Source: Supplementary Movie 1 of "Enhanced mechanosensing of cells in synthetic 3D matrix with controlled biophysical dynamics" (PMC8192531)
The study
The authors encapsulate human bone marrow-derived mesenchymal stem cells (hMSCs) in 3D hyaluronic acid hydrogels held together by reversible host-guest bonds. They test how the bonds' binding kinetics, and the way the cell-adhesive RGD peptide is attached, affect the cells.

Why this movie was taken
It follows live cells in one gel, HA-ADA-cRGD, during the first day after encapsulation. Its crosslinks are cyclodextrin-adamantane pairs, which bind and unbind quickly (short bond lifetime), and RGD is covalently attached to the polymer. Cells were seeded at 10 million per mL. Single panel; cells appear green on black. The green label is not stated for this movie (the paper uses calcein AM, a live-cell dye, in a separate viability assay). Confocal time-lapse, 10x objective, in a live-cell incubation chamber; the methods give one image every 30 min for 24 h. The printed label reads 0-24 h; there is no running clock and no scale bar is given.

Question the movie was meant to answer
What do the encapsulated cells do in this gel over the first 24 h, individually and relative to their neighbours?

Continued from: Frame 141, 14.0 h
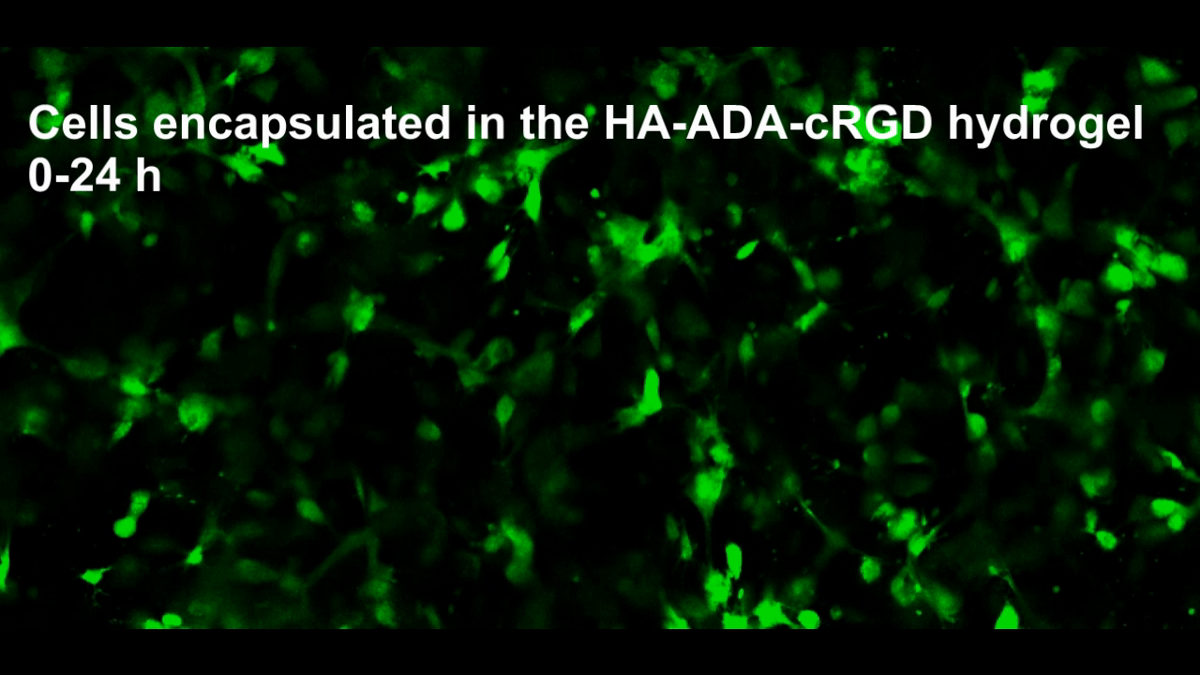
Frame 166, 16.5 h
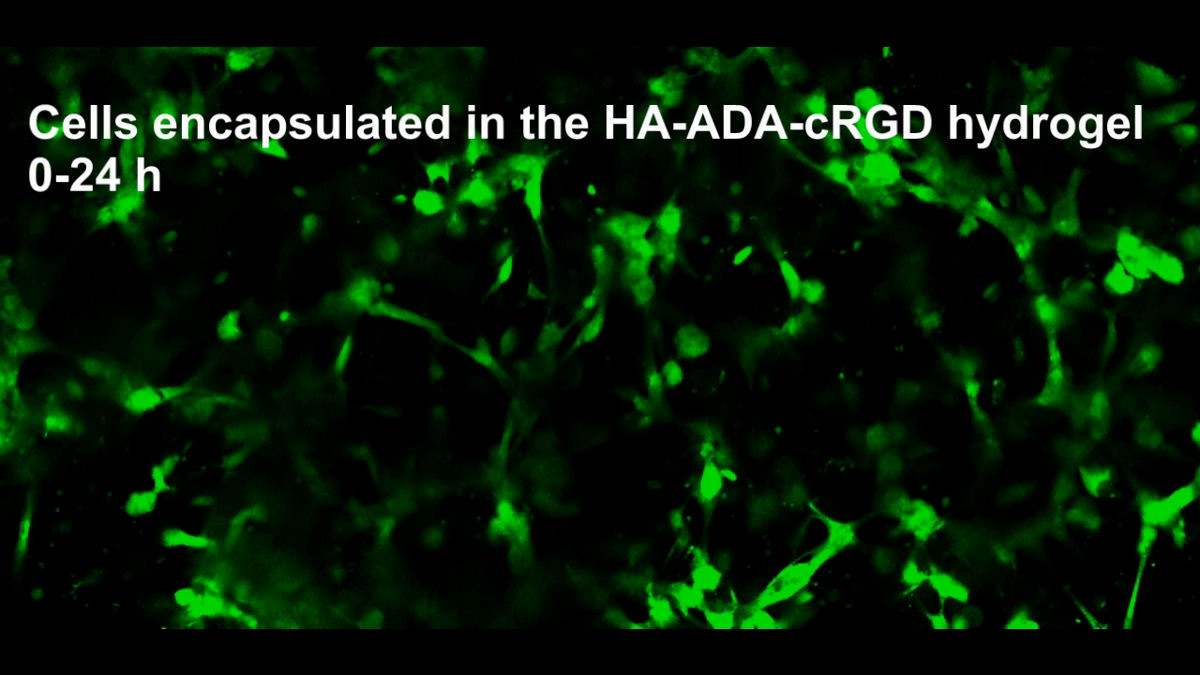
The stem cells are now linking small groups into cords, a multicellular order that fits neither isolated spreading nor one large aggregate. Left of centre, the strand present at 14.0 h sharpens into a long process reaching a junction, which also receives elongated cells from the bridged group and a limb from the cluster below. The strand thus lasts, although focus adds to its clarity and continuous cell-cell contact is unproven.

In the close-up, a thin branched process proves to be the tip of a large elongated body. The body was already present as a haze below the branch point; it sharpens in place at 15.0 h, is crisp by 15.5 h and persists. The cell therefore probably rose into focus, already stretched and anchored at several points, rather than advancing along the arm. Such a shape fits lasting integrin grip on covalent RGD under myosin tension. Near the lower right edge, separate bodies likewise give way to a branched, long-tailed form.

Remodelling continues: the pointed-foot cell gives way to small rounded bodies, and the ragged cluster below it shrinks to a compact, tapered body.

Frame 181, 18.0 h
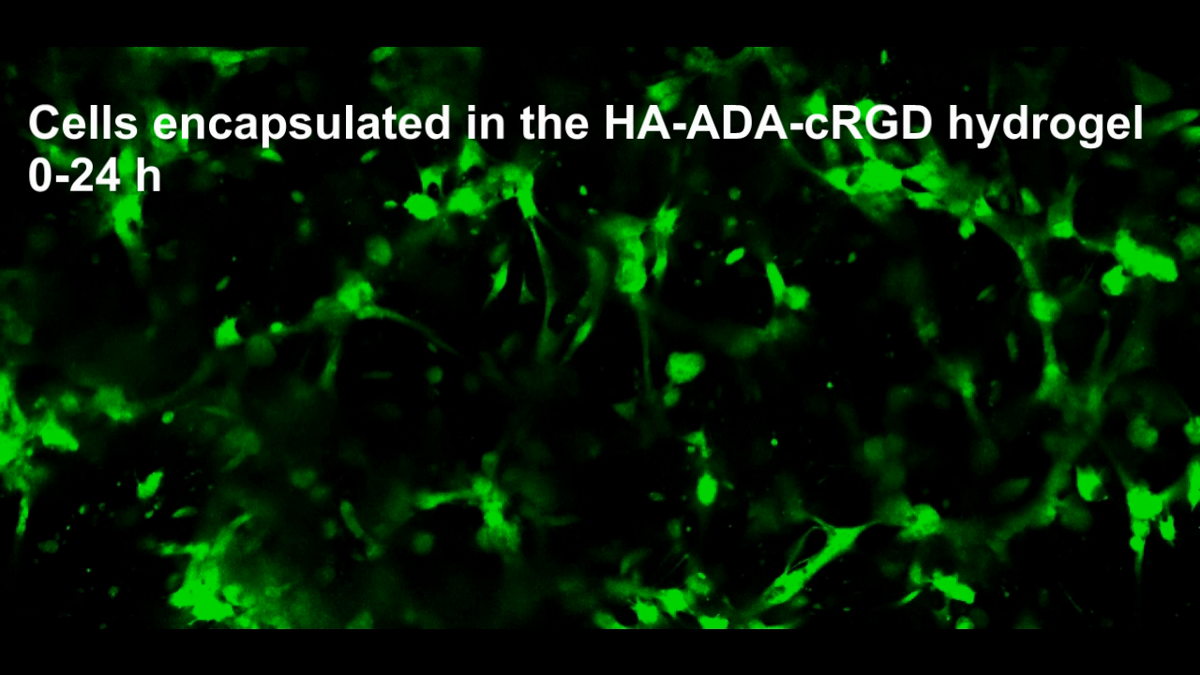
The stem cells are rewiring their cords rather than simply adding to them. The junction left of centre loses two inputs: the long process from the left shortens or fades from about 17 h, and the limb from the cluster below dims as that cluster sends an arm sideways. Meanwhile a cell beneath the title holds a clearer process down to the junction, and the bridged group gains a thin downward strand. Probably myosin tension withdraws weakly held arms while integrins keep others on covalent RGD, though focal change could hide some links.

On the right, aligned bodies and faint strands now outline an arc toward the anchored elongated cell, suggesting a looser network.

In the close-up, a dumbbell-shaped form separates at its waist by 17 h; its lower part then dims, with small bright remnants nearby. A pair parting, detachment of a fragment or depth change could explain this. The left-edge and bottom groups become denser, so local compaction continues alongside remodelling.

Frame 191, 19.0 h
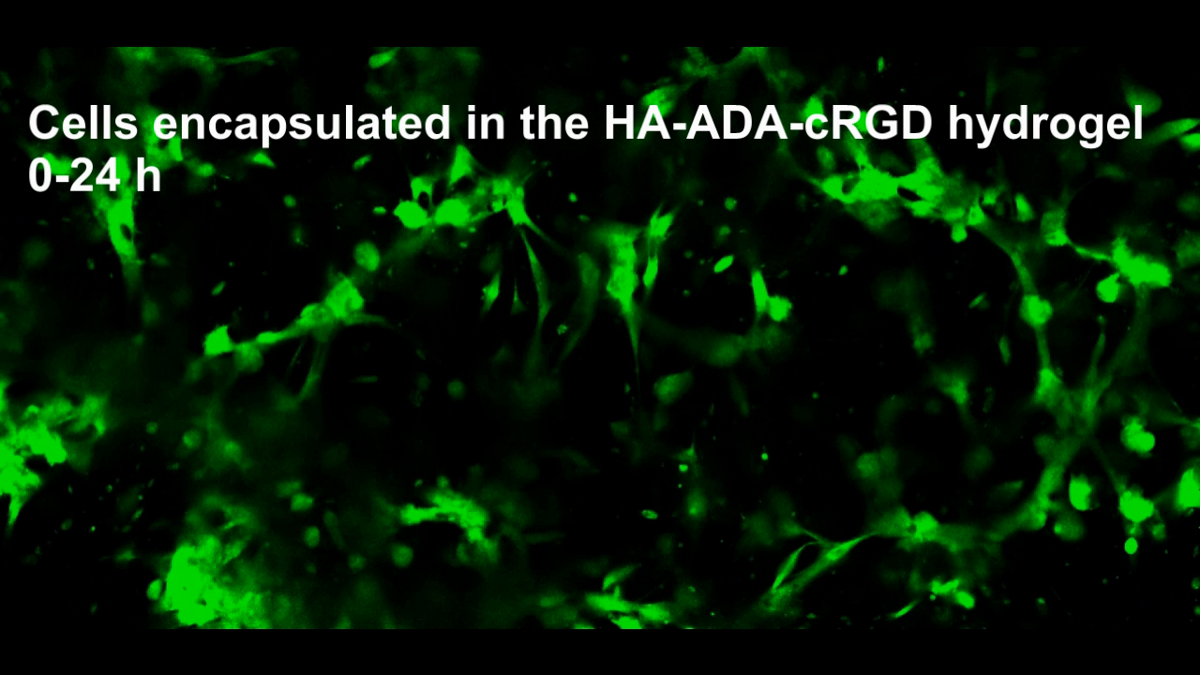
The stem cells are consolidating parts of their network while thinning others, so the cords persist as their constituent cells change shape. Left of centre, the beaded row beside the cluster that had fed the old junction closes into a brighter, nearly continuous cord by 19.0 h, as the cluster's opposite tail, once the long process to that junction, shortens or fades. The junction itself is now only a haze. In the bridged group, bright cytoplasm fills the base of the downward strand into a long taper, while its far end dims. Cells probably slide or spread along anchored arms and withdraw others, though links across depth remain uncertain.

The right-hand arc gains clearer continuity, strengthening the network reading. Yet the large anchored cell near its lower end narrows into thin strands with gaps, so the broad body was transient or left focus. The bottom-left cluster loses its spreading arm and compacts; the left-edge group also packs tightly.

In the close-up, several bodies dim together, including a bright oval cell, favouring depth change over death. They shift farther than cells on the right, consistent with uneven gel deformation.

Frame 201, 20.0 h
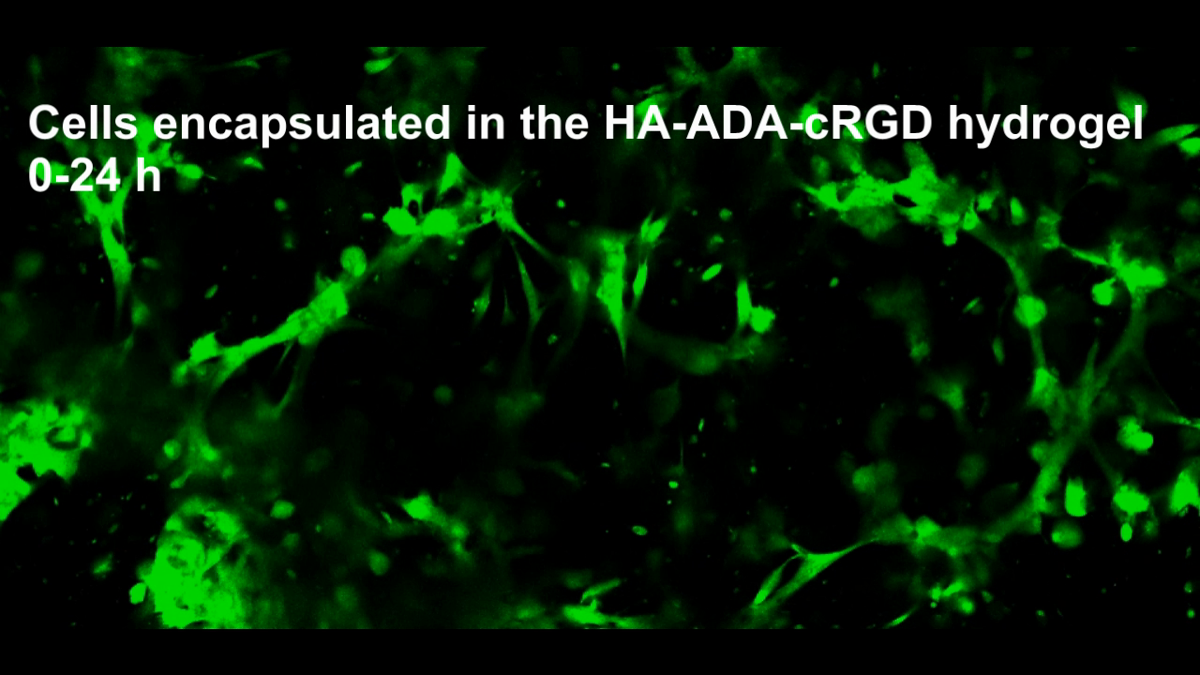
The stem cells are strengthening the left-hand cord and branching it toward the cells below, so the network is gaining links as well as remodelling. Along the cord, the remaining beads and narrow necks fill in until it forms a thick, continuous band by 20.0 h. A round cell beneath its far end gives way by 19.5 h to a tapered limb that curves down to hazy bodies above the bottom-left cluster and persists. Probably that cell spread along an existing path or neighbour, pulling on covalent RGD and cell-cell contacts while the fast-exchanging mesh rearranged. The bodies below also brighten, so part of the limb may simply have come into focus.

The bottom-left cluster's upper ring of cells becomes clearer, suggesting a group with cell-poor pockets rather than a solid ball. Meanwhile the ragged cluster to its right loses its broad body, leaving a small tapered remnant, through retraction, dispersal or depth change. The right-hand arc keeps its layout, showing that established cords can stay stable while others reorganise.

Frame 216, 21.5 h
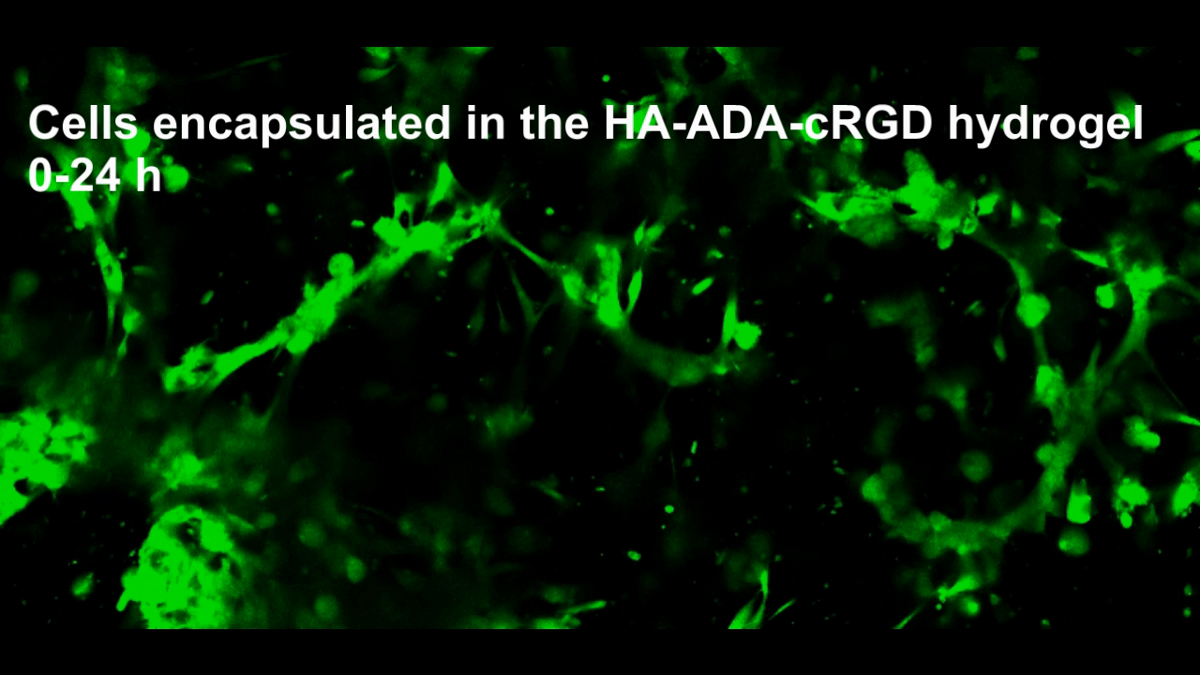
The stem cells are tightening their strands into loops while shedding weaker ties. The cord left of centre fills in its last dim stretch, up to the group beneath the title, forming one thick band that replaces the earlier route through the lost junction. From that group, a clearer strand leads to the bridged group, where a cell draws in its pointed tail by 20.5 h and the faint curved bridge to its right brightens and holds. Probably cells spread along existing bridges, which cadherin contacts and myosin tension consolidate, though focus may add continuity.

At the lower right, the elongated cell shifts away from the arc; its connecting strand lengthens and thins, then is no longer visible at 21.5 h, suggesting a tether that yielded under tension or left focus. The arc instead joins cells on its inner side, curving toward a ring around a cell-poor space.

The limb descending from the left cord's far end dims, weakening that added link, while a second limb, nearer the cord's middle and with a round cell at its base, stays visible. The bodies below gather into a compact clump. Short-lived crosslinks probably let the gel give way to these movements.

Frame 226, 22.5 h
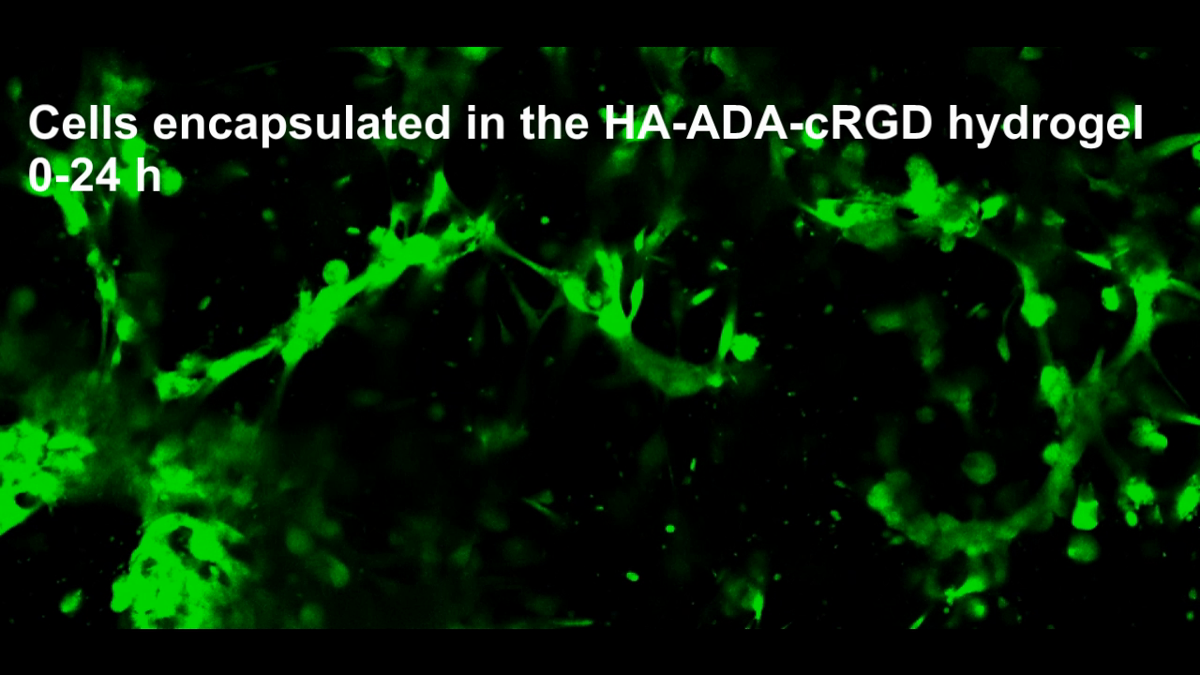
The stem cells mostly maintain their cords and loops in this interval, with change concentrated around one limb and the groups at the lower left. Below the middle of the left cord, the round cell at the base of the second limb becomes conical by 22.5 h, with its cytoplasm tapering into the strand. The limb at the cord's far end, by contrast, stays faded, so one tie strengthens as the other is lost. Probably actin extends the conical cell along a path already anchored to RGD or a neighbour, while myosin keeps it taut.

The clump above the bottom-left cluster brightens, and faint signal fills the space between the two and toward the left-edge group. Cells may be bridging these groups, but material rising into focus could look the same. The cord's left end and the bodies below it shift downward together, whereas the right-hand ring moves less, again suggesting uneven gel deformation.

The curved bridge near the centre becomes denser. At the lower edge, a spindle-shaped cell gives way to a compact body, so individual cells still retract, or change depth, beside stable cords.

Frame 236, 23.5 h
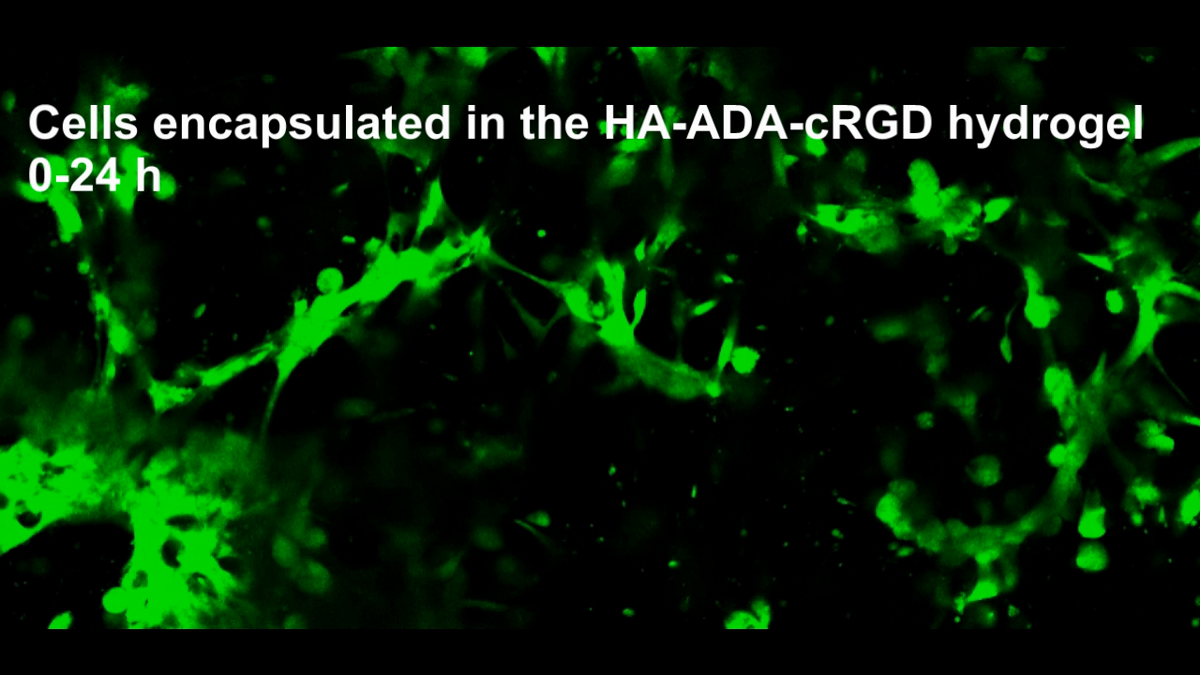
The stem cells at the lower left now appear joined in one continuous multicellular mass, supporting the bridging suggested at 22.5 h. By 23.0 h the clump above the bottom cluster has brightened and filled in. By 23.5 h it merges in outline with that cluster and with the left-edge group, as the signal between the groups rises more than fourfold in an hour. The smooth, inward-curving margin suggests cells under shared myosin tension, held by cell-cell contacts and RGD. Several cell-poor pockets remain, so this is not a solid ball. Saturated signal, and hazy cells rising into focus or shifting into the gap, could exaggerate the continuity.

The second limb, from the middle of the left cord, sharpens into a longer, taut strand reaching the hazy edge of this mass, reinforcing that link, while the mass shifts downward. The fast-exchanging network probably lets cells pull neighbours together without breaking established cords: the central bridge and right-hand ring keep their layout, although the strand from the group beneath the title to the central group thins. Over the day, initially rounded cells have thus spread and assembled into interconnected cords and clusters, with some rounded cells remaining.

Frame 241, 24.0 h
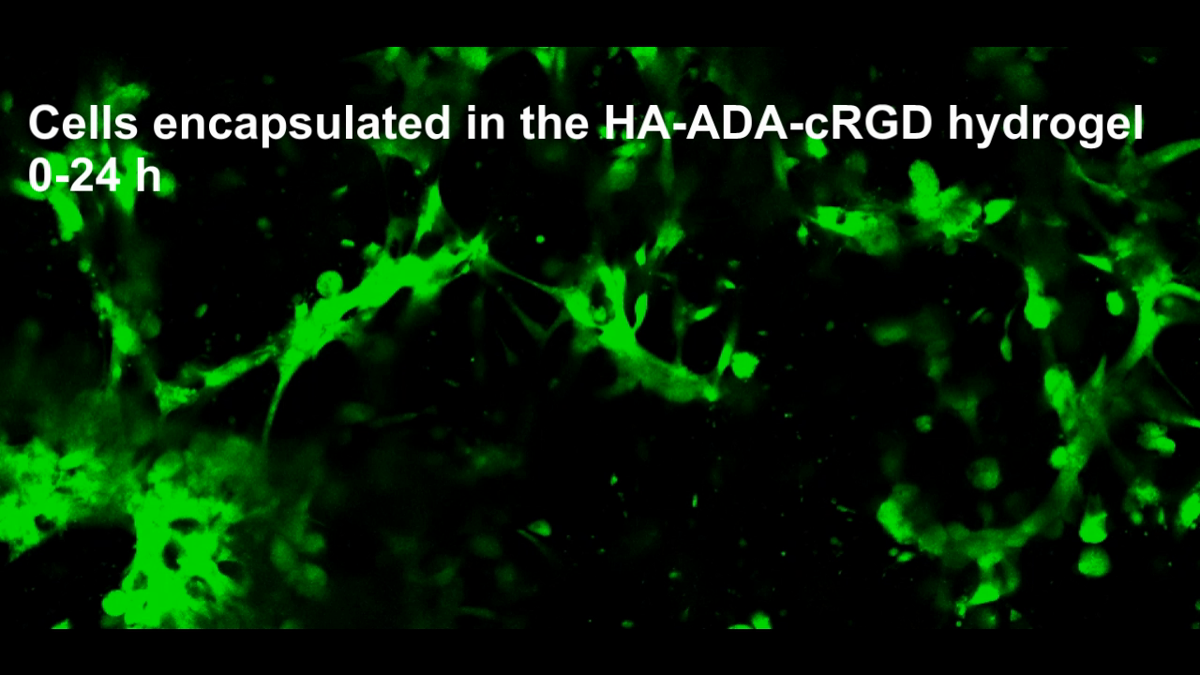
The stem cells end the day holding their cords and loops, with little new assembly. The second limb, below the middle of the left cord, sharpens into a taut strand that still reaches the hazy edge of the lower-left mass. Its straightness suggests steady tension, which the movie does not measure. The cord's far end and the cells beside it shift only slightly, while the right-hand ring and central bridge keep their layout.

Within the mass, the left-edge group and the bridge to the bottom cluster dim by about a tenth, and separate bodies become easier to distinguish. The groups nevertheless stay joined in outline, far brighter between them than at 21.5 h, and the inward-curving margin and cell-poor pockets remain. This looks like a cohesive group of distinct cells rather than a fused or solid body.

Over 24 h, then, mostly rounded cells became a partly connected network. Covalent RGD grip and rapidly exchanging bonds plausibly permit this, but one gel cannot separate their contributions.

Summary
The stem cells probably grip covalent RGD through integrins and pull with actin and myosin, while short-lived cyclodextrin-adamantane bonds let the mesh rearrange. Neither the forces nor the bonds are visible here. At 0 h most cells are rounded and scattered, though a few already extend fine processes. Through about 6 h protrusions come and go, and many apparent groups form and dissolve because cells change depth. From about 8 to 11 h, tapered, spindle and star shapes become common and last longer; a first bridge of cells forms at the lower left and is lost by 11 h. Outlines more than twice as long as wide rise from roughly one in eight (0-6 h) to about a third (10.5-13.5 h) and nearly half (15-19.5 h). By 14-16.5 h, elongated cells and small groups line up into cords. From 18 to 21.5 h, cords thicken, an early junction is lost, and strands curve into loops, while a dense mass grows at the lower left. At 24 h, a partly connected network surrounds spaces with few cells in focus. The lower-left groups stay joined in outline as distinct cells, and some rounded cells remain.

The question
The movie answers this partly. It clearly shows the population changing from mostly rounded, dispersed cells (0 and 4.5 h) to many tapered or elongated cells (14 h), then to cords, loops and a dense cluster (20 and 24 h). Individually, cells spread and reshape; collectively, neighbours gather and align. It does not establish how far single cells migrate, because 30 min intervals, depth changes and shared displacement prevent reliable tracking. Physical cell-cell junctions are also unproven, as is any contribution from division. Alone, this movie cannot assign a cause. The paper's companion film of the HA-ADA-pRGD gel, in which RGD is attached differently, helps: cells there stay mostly rounded over the first day and on day 3, without cords. The way RGD is attached therefore probably matters for spreading and assembly. Neither film varies bond lifetime, so its role is untested here.

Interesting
1. Cells order into cords and loops around cell-poor spaces (20 and 24 h), resembling early vascular-like networks only in shape. The paper's day 3 reconstruction of this gel shows interlaced elongated cells with gaps through the imaged depth, so settling into one plane is unlikely to be the whole story. I am confident of the pattern and unsure of its cause. Cadherin blockade and myosin inhibition, with labelled gel, would test tension-guided assembly.

2. Neighbouring cells are carried together: the field narrows sideways by about 13% over the first 14 h, and lower-left cells move about four cell diameters between 10 and 14 h while right-edge cells move less than one. It is tempting to credit traction, but the pRGD gel, whose cells stay round, narrows even more (about 25%). Passive gel shrinkage, settling or flow can thus explain much of it. I am confident of the displacement and doubtful that cells drive most of it. Embedded beads in a cell-free gel, and blebbistatin, would separate the two.

3. A faint strand sometimes precedes a clearer limb along the same path (19-20 h), as if early arms serve as tracks. My confidence is low, because the other striking case (15.0 h) was a stretched cell already present as a haze that sharpened in place. Sparse two-colour membrane labelling with faster 3D imaging would show whose cytoplasm follows each arm.

